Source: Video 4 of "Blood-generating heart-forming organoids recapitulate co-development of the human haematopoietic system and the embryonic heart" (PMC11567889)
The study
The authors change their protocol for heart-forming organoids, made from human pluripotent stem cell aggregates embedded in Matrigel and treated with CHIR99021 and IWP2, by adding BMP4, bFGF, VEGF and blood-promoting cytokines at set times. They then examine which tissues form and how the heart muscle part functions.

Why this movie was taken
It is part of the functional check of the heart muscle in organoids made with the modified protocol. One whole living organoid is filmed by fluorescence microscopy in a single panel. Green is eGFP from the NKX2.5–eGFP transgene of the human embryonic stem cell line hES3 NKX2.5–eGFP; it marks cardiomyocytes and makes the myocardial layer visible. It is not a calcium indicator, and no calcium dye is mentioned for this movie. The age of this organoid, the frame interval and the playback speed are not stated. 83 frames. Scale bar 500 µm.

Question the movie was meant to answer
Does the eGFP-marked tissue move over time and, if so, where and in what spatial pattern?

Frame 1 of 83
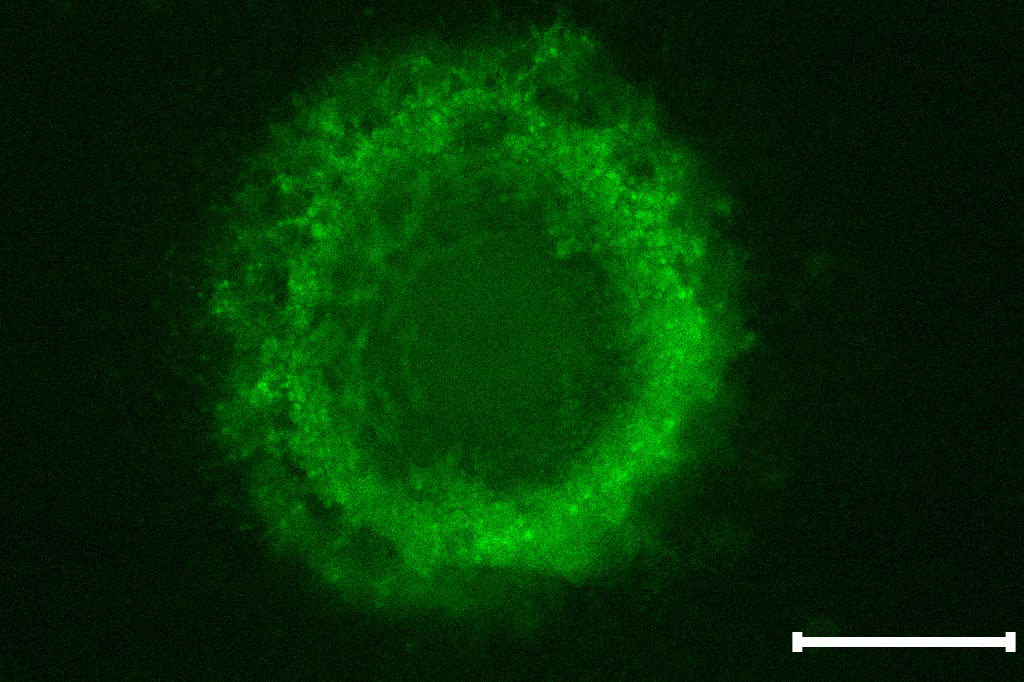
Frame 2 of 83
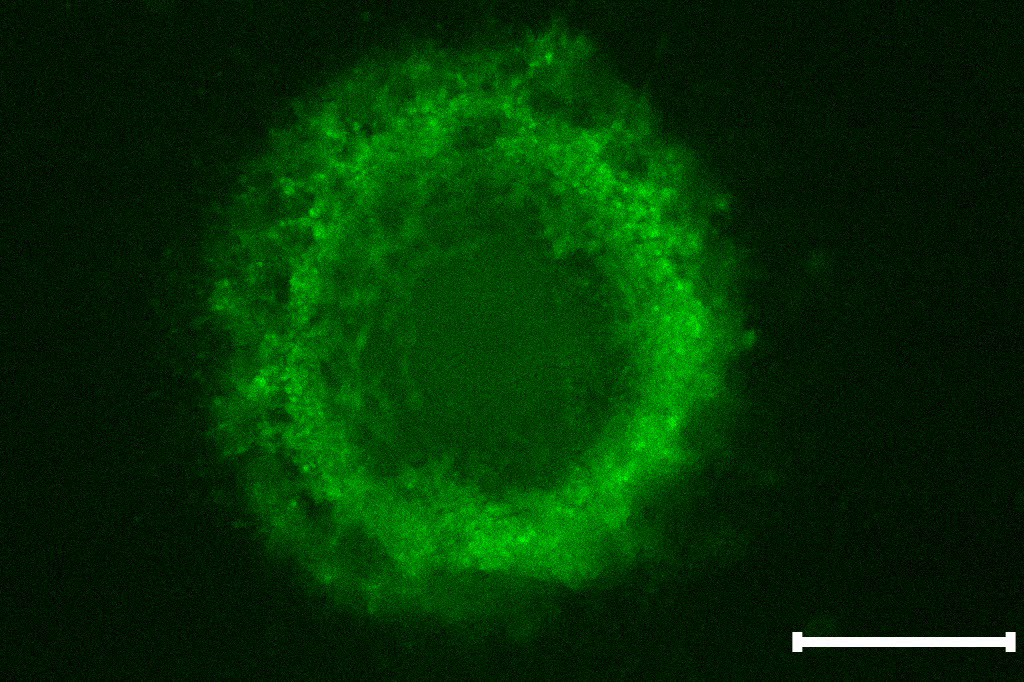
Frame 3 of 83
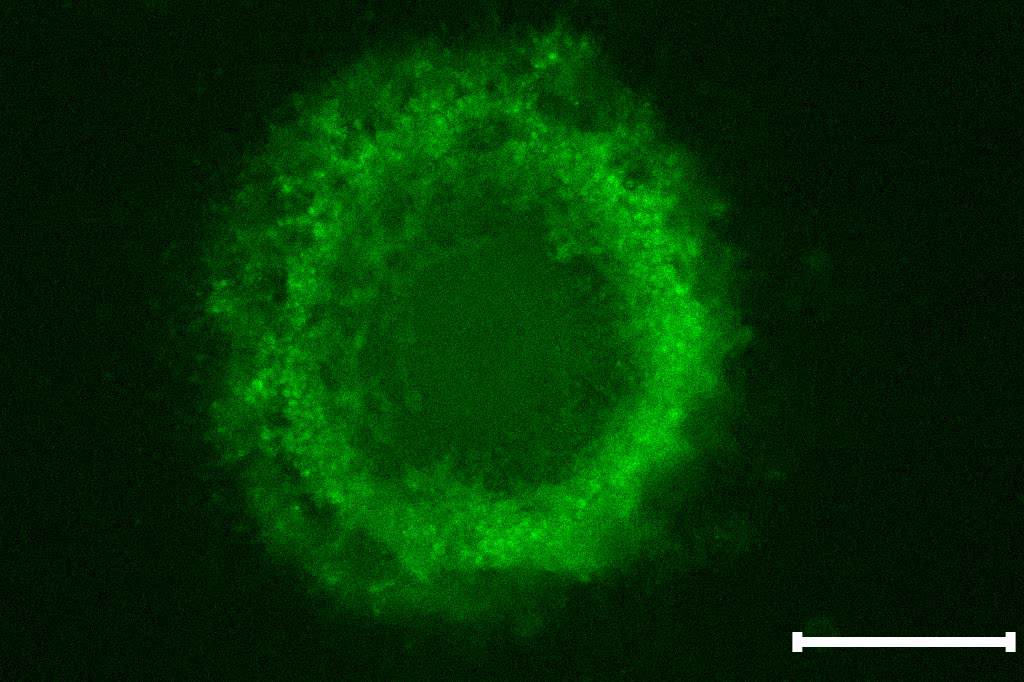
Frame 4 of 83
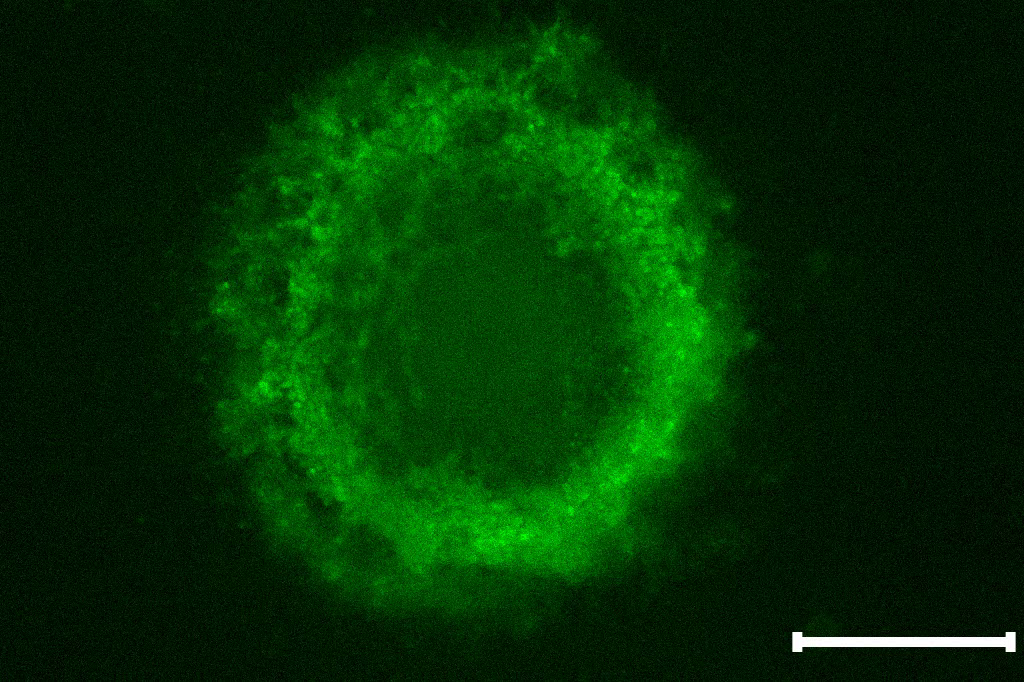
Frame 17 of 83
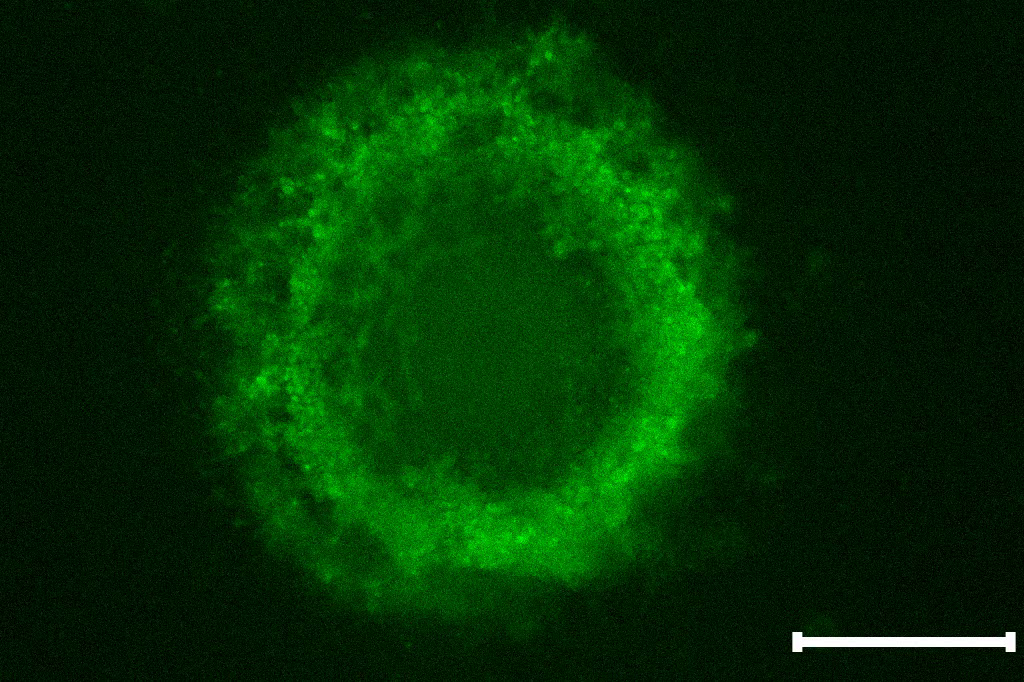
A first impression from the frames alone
Contraction circulates one way round a closed muscle ring, with no sampled rest. Seen: the shortest sector passes from knob arc to far end of the band to mesh, once per three-frame cycle, for about 27 cycles, with no skipped or reversed cycle found; the kymograph shows the same repeat. Known: closed rings of stem cell-derived cardiomyocytes can sustain re-entrant waves. Inference: the organoid may have built an anatomical re-entry circuit around its core. A pacemaker beside the knob plus recoil, or aliasing of a faster beat, remain possible, and three samples per cycle cannot separate them.

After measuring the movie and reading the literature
Nonstop circling heartbeat in a heart organoid ring
In the one human heart organoid filmed here, the squeeze of the muscle ring appears to run round in one direction in all 27 recorded beats with no sampled pause, which fits a self-sustaining electrical loop that was not tested, whereas the paper's other 'circular beating' organoid sends a wave part-way round and then rests.

Re-entry itself was not tested and cannot be from this file: that needs fast voltage or calcium mapping, a premature stimulus, or a cut through the ring. What is seen is movement, in one organoid, at three samples per beat.

Frames repeat every three (correlation +0.80 at lag 3, -0.39 at lags 1 and 2). Optical flow, the same in four of four stretches of film, shows one sector of the muscle ring shrinking at a time: bottom, upper left, right, then bottom again. The phase of areal strain makes one turn round the ring in 27 of 27 cycles and in 36 of 36 analysis settings. Stage motion, flicker or a looped clip does not fit. The observation is confirmed, as an apparent clockwise order.

Re-entry is partly supported. Two fronts from one pacemaker would make left and right contract together; they do not, and simulated cases gave no turn in 14 of 15. The interval varies by 0.5% within runs, or 1.4% counting slips every 21-22 frames that I infer are recording hiccups. All three sampled states move at these slips, so none looks like rest, though two of three slips barely exceed the control.

Against it, a single turn does not prove a closed loop: open arcs beside a line of block gave one in 13 of 15 simulations, and at 80% transit their jumps overlap those measured. Phase advance is uneven, steep near the knob, with inner-annulus steps up to 141 degrees. A faster wave running the other way would look the same. Video 6 gave no usable winding control.

The other movies show the contrast. Video 3, with the same 'circular beating' label, has a one-way wave lasting about 2.2 frames that stops at a gap, then rests, every 22-30 frames. Videos 1, 5 and 6 also rest most of the time. Continuous circulation was found in 0 of these 4. The match between Video 3's transit and the 3.0-frame period here holds only if frame interval and ring size agree, which is unknown.

The paper names circular beating and shows this movie; its beat-rate plot has no spatial analysis. The parent paper calls the pattern typical. Spontaneous re-entry in human stem-cell cardiomyocyte rings is established, also in atrial rings. What remains is a probable new case of a known kind, and a caution that one label covers two different dynamics, one organoid each.

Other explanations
1. Fast pacemaker beside a line of block, one-way open-arc wave filling most of the cycle, about 28%. For: Video 3 shows this geometry (earliest at 30 deg, latest at 120 deg, jump of about 2 frames across a gap at 60-90 deg, where signal is weak); a steep phase step lies near 75 deg here; simulated open arcs gave winding of magnitude 1 in 13 of 15 cases, and at 80% transit the jumps were 66-114 deg, overlapping the 52-93 deg measured on the whole ring and outer annulus with 12 or more sectors. Against: no sampled rest and small jitter; transits of 60% or less gave jumps above 100 deg. Not excluded. 2. Pacemaker with two colliding fronts plus recoil, about 4%: simulated winding 0 in 14 of 15 cases (the exception had a 156-deg jump); left and right should contract together and do not. 3. A free spiral, or more than one wave, about 6%: winding +1 argues against two waves. 4. Imaging artefact, about 2%: motion differs by sector, no repeated frames, bleaching runs through the film. Separate question, aliasing: about 15% that direction or rate is wrong; a beat of 1.5 frames running the other way gives the same images. The forward slips favour the apparent direction only if they are lengthened intervals.

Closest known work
Nearest: PMC7070090 (opened): self-organized rings of hiPSC cardiomyocytes with spontaneous re-entrant waves, no long rest, 2.4-3.3 Hz against 0.21 Hz without. Same behaviour and topology; differs in being an engineered ring mapped by calcium imaging. PMC8192303 (opened): parent HFO paper, 'typically, a circular beating pattern' by calcium imaging; same tissue type, no re-entry wording or frame rate found. PMC6946709 (opened): atrial ring tissue with single circular re-entry, ventricular tissue seldom; the BG-HFO cells patched are 75% ventricular-like. PMC7031392 (opened): model of circulating waves in such rings. PMC11838751 (abstract only): activation mapping of cardiac organoids. Left as new: only the probable occurrence in a self-organized heart-forming organoid, and that one label covers two dynamics. No such report was found in eight searches limited to openly licensed papers.

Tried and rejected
Winding as proof of a closed loop: rejected, since open arcs gave it in 13 of 15 simulations. Two-front pacemaker: rejected. Winding as a control in Video 6: of six Fourier bins, four gave 0 and two gave -1, with jumps over 100 deg in five of six; beats there are sparse and irregular, so it is uninterpretable as a negative control, and the flow-winding measure has no clean control from another movie. First Video 6 run timed out. Time base: only decoded frames, interval unknown. Video 2 sector analysis and ring-size comparison with Video 3: not done.

